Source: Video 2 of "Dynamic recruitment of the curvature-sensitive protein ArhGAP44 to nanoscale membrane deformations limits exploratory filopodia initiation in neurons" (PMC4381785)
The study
The authors use cultured rat hippocampal neurons to ask what ArhGAP44 does to dendritic filopodia, the thin actin-based protrusions on dendrites. ArhGAP44 has a membrane-curvature-sensing N-BAR domain and a GAP domain that acts on the small GTPases Rac1 and Cdc42. They change its level or activity and film living dendrites.

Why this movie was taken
It is the example for neurons expressing ArhGAP44(R291M), a point mutant designed to lower, but not remove, GAP activity; other movies show control and knockdown neurons. The neuron was transfected after 11 days in culture and imaged 24 h later on a spinning disc confocal microscope. Single greyscale fluorescence panel of a dendrite; the caption does not say whether the signal is the tagged mutant or a separate marker. The authors score protrusions and nodes (thickened regions of the dendritic shaft). One frame every 60 s, 9 frames, printed clock 0 to 8 min. Scale bar 2 µm.

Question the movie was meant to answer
In a neuron expressing this mutant, do protrusions or nodes appear, change or disappear along the dendrite over several minutes?

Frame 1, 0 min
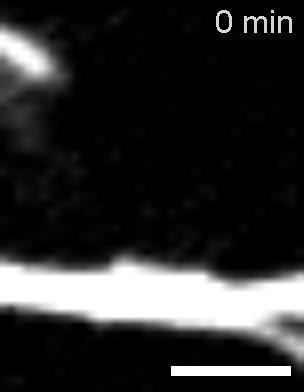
This is a stretch of dendrite from a young hippocampal neuron, about 12 days in culture, an age at which dendrites are typically still sending out filopodia, many of them exploratory precursors of spines. In other work, filopodia begin from local actin patches, with Rac1 and Cdc42 among the upstream switches of branched actin (PMC4559444), and they retract when that drive falls. ArhGAP44 could couple shape to signalling: its N-BAR domain senses curved membrane, while its GAP domain switches Rac1 and Cdc42 off. R291M weakens the second step, but the mutant is expressed on top of the rat neuron's own ArhGAP44, so total GAP activity could be raised by its residual activity, or lowered only if it displaces the normal protein. The experiment asks whether such a dendrite still starts, reshapes or loses protrusions and nodes.

At the start, the dendrite is a continuous shaft roughly 0.75–1 µm thick, mostly smooth, with no long filopodium along its middle. The shaft widens modestly mid-segment, with a low bump on one side that could be a node, a stubby protrusion or an early initiation site; one frame cannot decide. A thinner process forks from the opposite side near one end, either a protrusion or a crossing neurite. A separate bright neighbouring process ends in the field, its origin out of view, and a very faint veil trails from it toward the dendrite. The shaft is saturated, so its internal signal cannot report local ArhGAP44 or actin enrichment.

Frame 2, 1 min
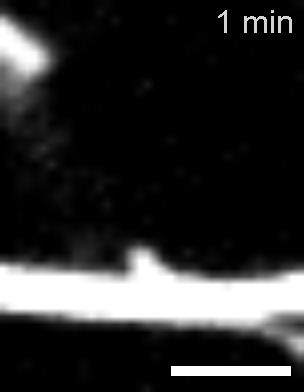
The dendrite has turned a broad swelling into a discrete protrusion within one minute. At 0 min the widened stretch spanned about 1.5 µm of shaft. Now the shaft on both flanks of the bump has slimmed, and a blunt stub about half a micron tall and wide stands within that stretch, with a sloping shoulder. This favours reading the earlier widening as a node or initiation site. The stub sits roughly 0.3 µm along from the low bump's peak, toward the end where the side process forks off, so the bump may have moved as it grew, or a neighbouring patch took over.

Underneath, a branched actin patch driven by active Rac1 or Cdc42 has probably focused its push on a small area of membrane. Such an outgrowth shows that the expressed mutant does not abolish initiation here; it does not show that the mutant promoted it, since nothing in the frames reports Rac1, Cdc42 or GAP activity. A protrusion swinging into the focal plane could look similar, though the simultaneous slimming of the shaft argues for real reshaping.

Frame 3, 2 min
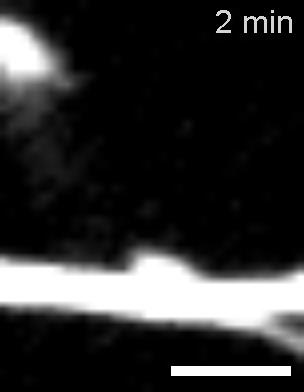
The dendrite has not extended its new stub into a filopodium; within a minute the outgrowth has broadened into a node-like dome. Its width has roughly doubled, from about 0.5 to 1 µm along the shaft, while its height has fallen slightly, to about 0.35 µm. The steep flank has stayed put, and almost all the widening lies on the opposite side, toward the side process's fork, where the sloping shoulder has filled in. The site therefore remains active, but its narrow focus lasted no more than a minute or two.

Probably the branched actin patch has spread sideways, pushing on a wider stretch of membrane without the parallel bundling that would drive a thin filopodium. Loose spatial confinement of Rac1 activity could do this, though that is a guess and need not involve the mutant. Alternatively, the stub leaned over, or a second bump rose beside it and merged; the saturated signal cannot separate these.

The neighbouring process has swollen and brightened near its end, with a faint tip ahead of it, so cytoplasm or membrane has probably moved in, unless it has come better into focus. The forked side process persists.

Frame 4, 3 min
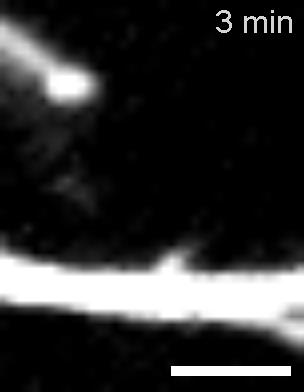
The dendrite has pulled in most of its dome and kept one narrow, pointed stub. The base has shrunk to about 0.6–0.7 µm, mainly by loss of the formerly steep side, and the stub leans away from that side with a faint tip. The outgrowth's peak has now moved about 0.85 µm in three minutes, always toward the side process's fork, while the forward limit of the active stretch has hardly moved. The push has therefore shifted along the shaft as it went from focused to broad and back, without making a long filopodium. Probably actin has been disassembling at the rear of the patch while a remnant still pushes at the front. A slow slide of the dendrite explains only part of the shift, because the fork moved much less. This gives no sign of a site locked into growth.

The neighbouring process changed more. Its broad bright end has become a rounded head, roughly 0.8 by 0.6 µm, on a thinner, dimmer stalk, and its bright front has advanced about 0.7 µm, partly by filling the faint tip seen a minute earlier. Cytoplasm or membrane, perhaps with actin, has probably moved into that tip. A focal shift or sideways swing could contribute, and its parent cell is unknown.

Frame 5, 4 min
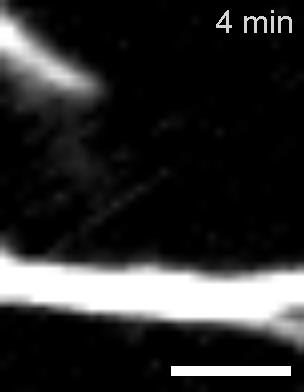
The dendrite has withdrawn its last stub, so this outgrowth appeared and disappeared within about four minutes without becoming a long filopodium. Where the pointed stub stood at 3 min, the shaft edge is now almost flat, with at most a very shallow rise of about 0.1 µm. The remaining actin push has probably ended, letting membrane tension and actin disassembly or rearward flow draw the membrane back. The cell's own ArhGAP44, residual activity of the mutant or other GAPs could have switched off Rac1 or Cdc42 there, though a tilt out of focus could also hide a small stub.

About 2 µm along the shaft, away from the side process's fork, a dim, straight, thin line about 2.4 µm long now runs obliquely outward. It was absent a minute ago, stands clearly above background along nearly its whole length, and in projection runs down to the shaft edge. It is a good candidate for a new filopodium holding little cytoplasm, extended in under a minute, but one frame cannot exclude a fine neurite crossing the focal plane.

The neighbouring process has lost its rounded head and tapers from a brighter stalk, while its tip has kept its reach. The head's contents have probably redistributed, so the filling was transient.

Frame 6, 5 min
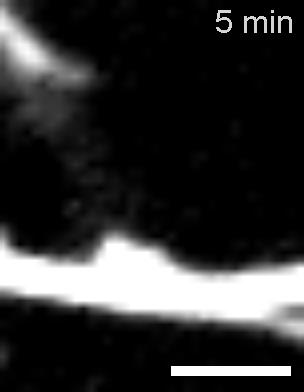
The dendrite has restarted outgrowth: within one minute the nearly flat edge has pushed out an asymmetric bump about 0.55 µm high with a base of about 1.4–1.7 µm, the largest outgrowth so far. Its peak lies roughly 0.6 µm along from the shallow rise seen at 4 min, but its sloping shoulder covers that rise, so this looks like renewed activity in the same zone rather than at a distant site. The 4 min withdrawal was therefore probably a pause, not the end of activity there.

The opposite edge has not bulged, which favours one-sided membrane pushing over general swelling of the shaft. Probably a branched actin patch has reassembled where active Rac1 or Cdc42 rose again; no signal here reports those GTPases or the mutant's effect on them. A stub tilting back into focus remains possible.

The faint oblique line is gone, so if it was a filopodium it lasted less than two minutes. The bright part of the neighbouring process has dimmed and drawn back by about 0.2–0.3 µm, but its faint veil has strengthened and now reaches down to the new bump. The two could be touching, and contact might favour outgrowth there, but one projected plane cannot tell contact from overlap.

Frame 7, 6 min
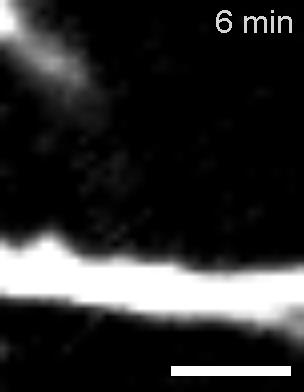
The dendrite has lost its restarted bump within a minute, and a smaller outgrowth now stands about 1 µm further along the same side, away from the side process's fork. At the 5 min site only a low, broad thickening and its far shoulder remain; the new peak, about 0.2–0.3 µm high on a base of roughly 0.7–1 µm, rises where the edge was almost flat. That is close to where the faint line of 4 min met the shaft, so this second spot may also have been active before. The initiation zone is therefore more mobile than a single fixed site re-firing, as I suggested at 5 min.

Probably one branched actin patch shut down while another assembled nearby, with active Rac1 or Cdc42 shifting or arising separately. A patch travelling along the membrane is also possible, as is inward movement of the rise seen at the field edge at 5 min; one-minute sampling cannot separate these. The outgrowth remains short, without the extension expected of a filopodium.

A very faint line on the opposite side of the shaft may be a fine filopodium, but is unconfirmed. The neighbouring process has dimmed except at its base, and the veil between it and the dendrite, present since the start, is weaker than a minute ago.

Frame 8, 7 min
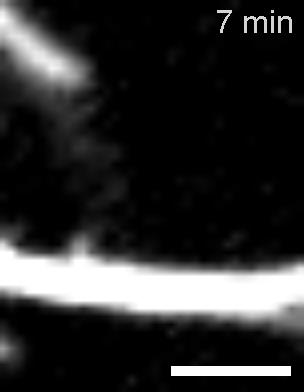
The dendrite has replaced its broad bump with a thin spike, the narrowest outgrowth seen rising directly from its bright edge. The 6 min bump has flattened, and a stub about 0.3 µm tall and 0.3 µm wide, near the resolution limit, now stands on its former flank, about 0.5 µm back toward the 5 min site. The low thickening left there has also smoothed out, so the node has dissolved while outgrowth has narrowed to one point.

Probably most of the branched actin patch has disassembled and a few filaments have become bundled, as in filopodial initiation, though the spike is still too short to call a filopodium. It is dimmer than the shaft, as expected of a thin process holding little cytoplasm. Since the peak first moved away from the fork and has now come back toward it, one patch travelling steadily in one direction cannot explain both steps; a bump entering at 6 min and moving toward the fork could explain the second.

The faint line on the opposite side has vanished, so it remains unconfirmed. The neighbouring process has refilled and brightened, and its veil reaches the dendrite next to the spike; contact is not resolved. On the opposite side of the shaft, another rounded structure has brightened at the field edge, either a new process tip or one coming into focus, while the forked side process has begun to fade.

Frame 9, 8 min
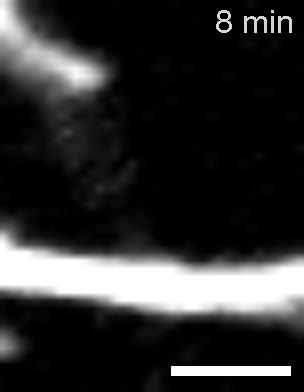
The dendrite has withdrawn its thin spike within a minute, so the narrowing at 7 min did not lead to a filopodium. The edge where the spike stood is now smooth. About 1–1.3 µm further along toward the side process's fork, where the edge rose slightly at 4 min and the 5 min bump had its shoulder, the shaft is thicker by about 0.1 µm, with a faint haze beside it. This could be a weak new outgrowth, but the shaft has also shifted sideways by about 0.1 µm, so I would not count it as a new protrusion or node.

Any filament bundling I proposed at 7 min was probably too slight or too short-lived to sustain extension. Across the movie, this mutant-expressing dendrite repeatedly starts small protrusions and broad swellings in one zone, then loses them within minutes. Outgrowth can thus still be switched off, perhaps by the cell's own ArhGAP44, residual activity of the mutant or other GAPs; whether R291M changes its frequency needs counts from many control and mutant dendrites.

The neighbouring process has advanced its bright front by roughly 0.35 µm, so it remains motile; contact with the dendrite is still unresolved. The forked side process has faded to a haze, while the structure at the field edge on that side stays bright.

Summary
In young dendrites, actin assembly downstream of Rac1 and Cdc42 pushes the membrane out, and GAPs such as ArhGAP44 end that drive. R291M weakens this off-switch in the expressed protein, but the neuron keeps its own ArhGAP44, so its total GAP activity is not known. Here the dendrite repeatedly started small outgrowths along about 2 µm of one side and completed none as a lasting filopodium. A widened stretch with a low bump (0 min) became a blunt stub (1 min), spread into a dome about 1 µm wide (2 min), narrowed (3 min) and flattened (4 min), its peak moving about 0.85 µm toward the side process's fork on the way. A new bump, the tallest at about 0.55 µm, rose in the same zone at 5 min, a smaller one about 1 µm away from the fork at 6 min, and a thin spike at 7 min; by 8 min that edge was smooth.

Probably, actin patches assembled and collapsed within one to three minutes. The neighbouring process filled, dimmed and refilled meanwhile, and the forked side process faded to a haze by 8 min.

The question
Yes: protrusions and node-like swellings appear, change and disappear. The clearest sequence is widening, stub, dome and loss at 0–4 min; further short outgrowths come and go at 5–8 min. The initial broad node is gone by the end, leaving a smoother shaft. No lasting filopodium formed. The thin 2.4 µm line at 4 min is well above background and runs to the shaft edge, so it may be a filopodium lasting less than two minutes, but it is seen only once.

The movie answers the descriptive question clearly for this segment, though nodes and short protrusions grade into each other and focus changes could affect small ones. It does not answer the role of GAP activity. In the study's marker-only example of node formation, low bumps of about 0.15–0.3 µm also come and go from minute to minute, so short-lived bumps are not special to the mutant. The authors caption a companion movie as Rac1 rescuing an R291M-dependent reduction in protrusions. Failure to build a lasting filopodium here fits that direction, and gives no support to reading the mutant as making outgrowth easier, but one dendrite cannot establish a rate.

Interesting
1. Outgrowth stays in one zone and mostly on one side, yet its peak moves: about 0.3 µm/min toward the fork at 0–3 min, then a jump back at 6 min and a step toward the fork at 7 min. This could reflect a mobile signalling domain, separate patches, or actin assemblies moving inside the shaft; in fly dendrites, actin blobs move both ways at about 1 µm/min and stall where branches form (PMC6168249). Confidence is moderate for clustering and low for mechanism. Filming faster z-stacks of a wider field with Rac1/Cdc42 sensors and an actin marker would test it.

2. The neighbouring process swells at 2 min, forms a head at 3 min, dims by 6 min and refills by 7–8 min, while its faint veil reaches the dendrite beside the bump at 5 min and the spike at 7 min. Pulsed cytoplasm or membrane flow and contact-linked outgrowth are possible, but so are a focus shift and simple overlap. Confidence is low. Volumetric imaging with separate labels for the two cells would distinguish them.

3. The forked side process fades while the main zone remains active. It may be retracting, perhaps through competition for actin or Rac1, or a crossing neurite may be leaving focus as another structure on that side brightens at the field edge at 7–8 min. Confidence is low; z-stacks, sparse labelling and local photoactivation of Rac1 could test this.

